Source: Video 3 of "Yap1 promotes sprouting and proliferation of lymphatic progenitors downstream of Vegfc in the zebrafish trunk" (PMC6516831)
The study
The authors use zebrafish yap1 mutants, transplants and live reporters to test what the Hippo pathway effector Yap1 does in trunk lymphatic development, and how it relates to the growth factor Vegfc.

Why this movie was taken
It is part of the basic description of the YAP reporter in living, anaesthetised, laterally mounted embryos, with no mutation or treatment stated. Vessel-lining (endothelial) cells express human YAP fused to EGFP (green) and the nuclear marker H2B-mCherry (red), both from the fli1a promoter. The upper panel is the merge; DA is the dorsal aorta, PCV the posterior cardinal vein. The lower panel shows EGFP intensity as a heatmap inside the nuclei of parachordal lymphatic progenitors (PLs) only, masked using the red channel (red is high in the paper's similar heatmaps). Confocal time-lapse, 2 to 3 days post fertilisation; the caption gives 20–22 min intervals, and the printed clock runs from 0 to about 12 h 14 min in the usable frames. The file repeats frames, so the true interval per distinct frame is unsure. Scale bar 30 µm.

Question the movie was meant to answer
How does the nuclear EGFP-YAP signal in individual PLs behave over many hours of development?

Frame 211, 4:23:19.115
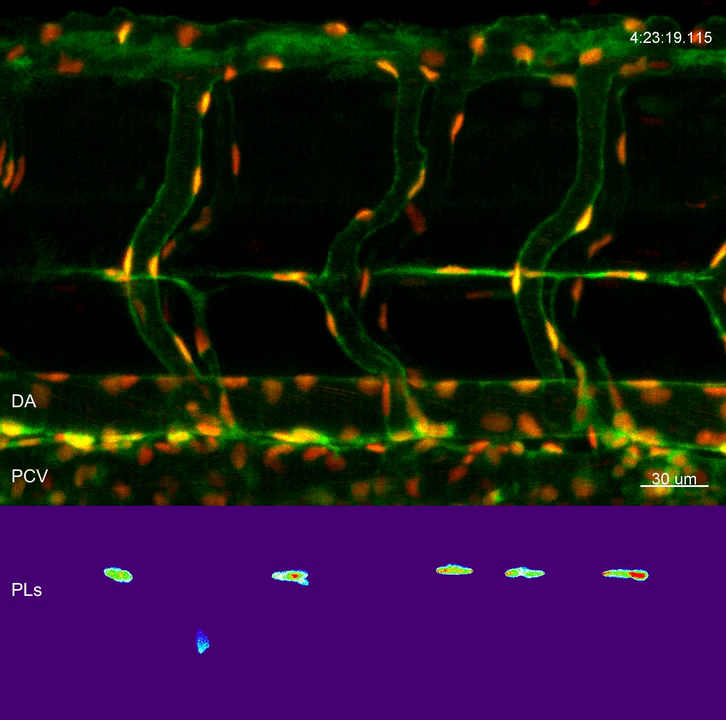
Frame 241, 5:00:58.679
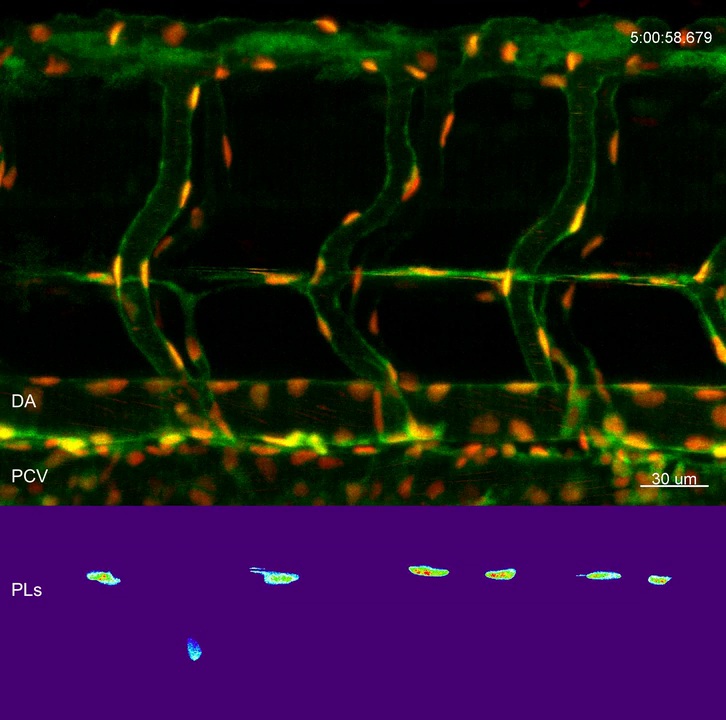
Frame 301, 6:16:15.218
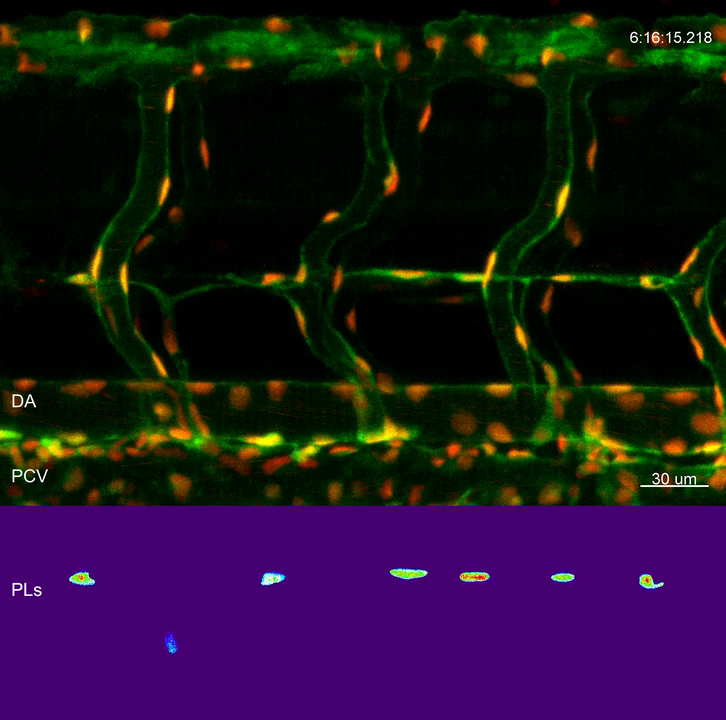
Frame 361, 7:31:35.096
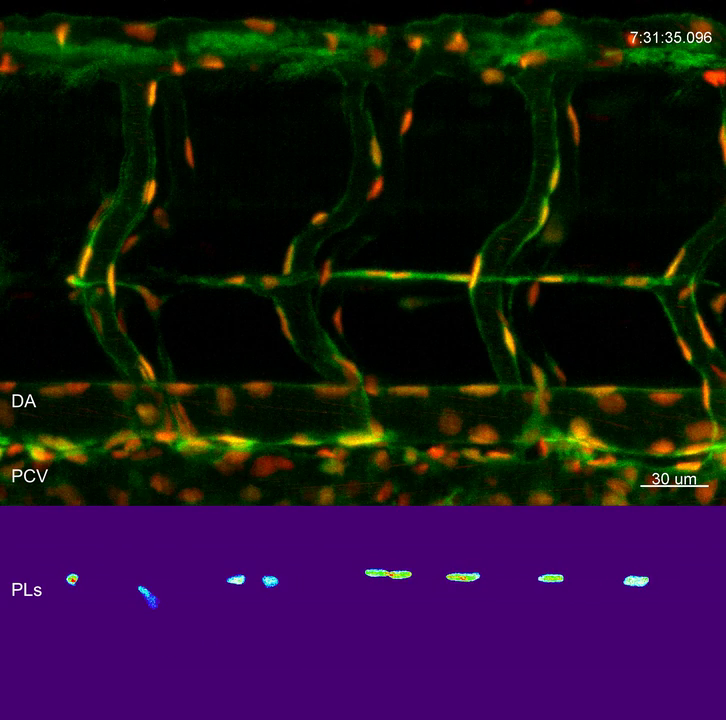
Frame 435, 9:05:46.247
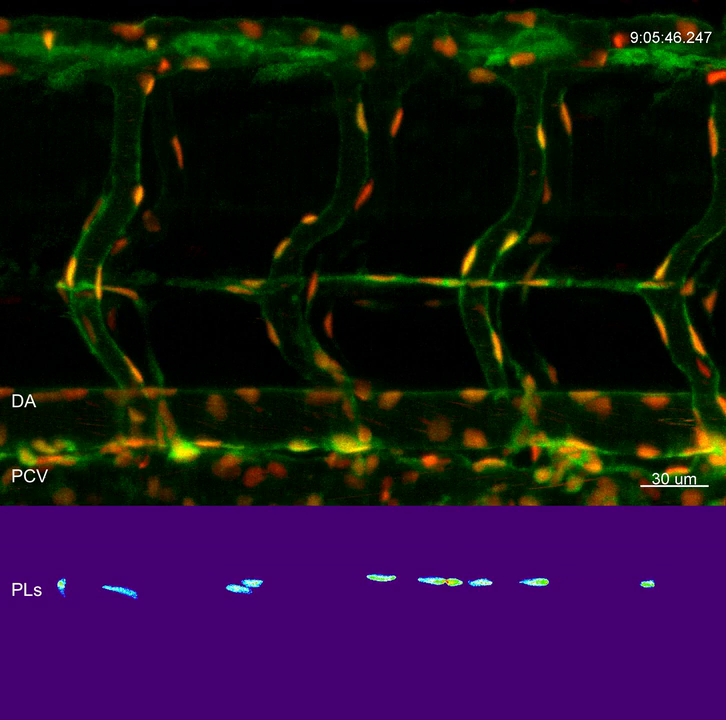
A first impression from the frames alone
The stalk PL's sudden climb coincides with mitosis of the PL it appears tethered to. Seen: the EGFP-YAP-filled link from stalk top to middle PL is clear and curved at 6:16-6:35. By 6:54 the middle PL has rounded and the stalk nucleus has lengthened from about 10 to 21 µm. By 7:13 the middle PL has two nuclei, the rear of the stalk nucleus has jumped about 15 µm, and the link is barely visible. The stalk PL then turns toward the first vessel, away from its former partner. Inference: mitotic rounding may pull on, then release, a mechanically coupled neighbour, so one PL's division would trigger another's arrival and set its direction. Established: rounding cells generate cortical tension. This is a single coincidence at 19-minute sampling, and the link faded and returned earlier without a jump.

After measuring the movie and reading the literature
Nucleus squeezes up stalk before neighbour divides
In one zebrafish embryo, the nucleus of a lymphatic precursor stretched and jumped up a thin cellular stalk as a connected neighbour divided, but it began stretching before the neighbour was seen to round up, and a similar jump in a second embryo happened without a neighbour dividing.

The tests that would settle cause, fast imaging and cutting the link, cannot be run on these files. What follows rests on 1 stalk cell in the main movie and 2 comparison events in one other.

A lymphatic precursor leaving the main vein must bring its nucleus up a thin stalk to the midline. The first reader noticed one such nucleus climbing just as a neighbour, joined to it by a fine process, divided, and suggested that the dividing cell pulled and then released it.

The coincidence is real. There are 40 distinct time points, 18.8 min apart. The neighbour has interphase shape at 6:35, is round at 6:54 and has two nuclei at 7:13. The stalk nucleus lengthens from 11 to 26 µm and its rear then jumps 15 µm.

The order speaks against a pull starting the climb. Measured from the aorta roof, the nuclear front sat at 18-21 µm until 5:39, then reached about 27 µm at 6:16 and 30 µm at 6:35, before visible rounding. With a stricter threshold the clear advance appears only at 6:35, so the lead is 19-38 min, shorter than the 75 min I first estimated before correcting for drift. The stalk's branch point did not shift towards the rounding cell (20.0-20.3 µm from the first vessel's nucleus). The nucleus then entered the opposite, stronger branch, present since the first frame.

Some measurements favour a weaker link. The process to the neighbour dims as that cell rounds, and the nuclear rear lets go in the next interval. But the process was nearly as dim at 4:42-5:20 without a jump, and a thread remained later.

Video 4 gives a control. In one clean event a nucleus strings out about 20 µm along a stalk and reaches the midline one 22-min interval later, while the resident cell stays unrounded; area and number fit one resident plus one arrival. A second event looks similar, but a gap between its two signals means that it could be two nuclei.

The best reading is nuclear translocation along a process already built (about 75%). Cell autonomy and force are inferred. An effect of division on the final release remains possible (about 10%).

Figures 1, 3 and 5 and Figure 1's supplement do not show this. The nearest paper opened, on endothelial mitosis in sprouts, describes local junction bending, not a moved neighbour. Nuclear squeezing is known from confined migration (abstracts). The proposed trigger is not supported.

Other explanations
1. Mitotic rounding pulls the stalk PL up (about 5%). For: coincidence in 1 event and a visible link. Against: front advance before visible rounding; apex not displaced; the nucleus goes the other way; event A.
2. Rounding or division weakens the link and lets the trailing nuclear lobe release (about 10%). For: link ratio falls 0.52 to 0.18 between 6:35 and 6:54, and the rear jumps in the next interval. Against: link was 0.27-0.35 at 4:42-5:20 without a jump; a thread persists; event A.
3. Shared cue such as Vegfc promotes both division and migration (about 8%). For: established PL biology; another PL also rounds at 6:54. Untested: no signal readout for this event.
4. Artefact (about 2%): drift excluded by the roof reference; the stretch spans several distinct time points. Movement during the z-stack may exaggerate length in single frames.

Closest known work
Nearest opened: PMC4610218 (passages): mitosis in zebrafish endothelial sprouts, with rounding, a thin bridge between daughters and bent neighbouring junctions. Same: local mechanics of a dividing endothelial cell. Differs: arteries and DLAV; no movement of a linked neighbour's nucleus in passages read.
PMC7904002 (passages): divisions and nuclei per secondary sprout at 15 min; 76% of control sprouts have one nucleus. Differs: no nuclear transit or neighbour coupling in passages read.
PMC8205915 (passages): secondary sprouting in grb2b mutants; neither feature in passages read.
PMC6516831 (source, opened): same movie; not described.
PMC12867410 and PMC13661264 (abstracts only): nuclear deformation in confined migration in general and in zebrafish neural crest.
Left as new: at most a description of a stretched PL nucleus in transit up its stalk, in 1 main event and 1 clean Video 4 event.

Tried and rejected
Withdrawn: the 75 min lead from image-row positions; after correcting for the aorta roof it is 19-38 min and depends on threshold. Withdrawn: event B as clean support, since no nuclear bridge is visible between its two signals. Minimal-path tracing of the link failed by placing the branch point at the stalk base; its values were discarded. Thresholds 60 and 75 lost the dim nucleus and jumped to another at 7:13. A cell at the second vessel divides at about 3:08-3:45 without a stalk jump, but it is not clearly the linked PL, so it is weak. Video 5 sampling was too coarse. Searches reach only openly licensed titles and abstracts.

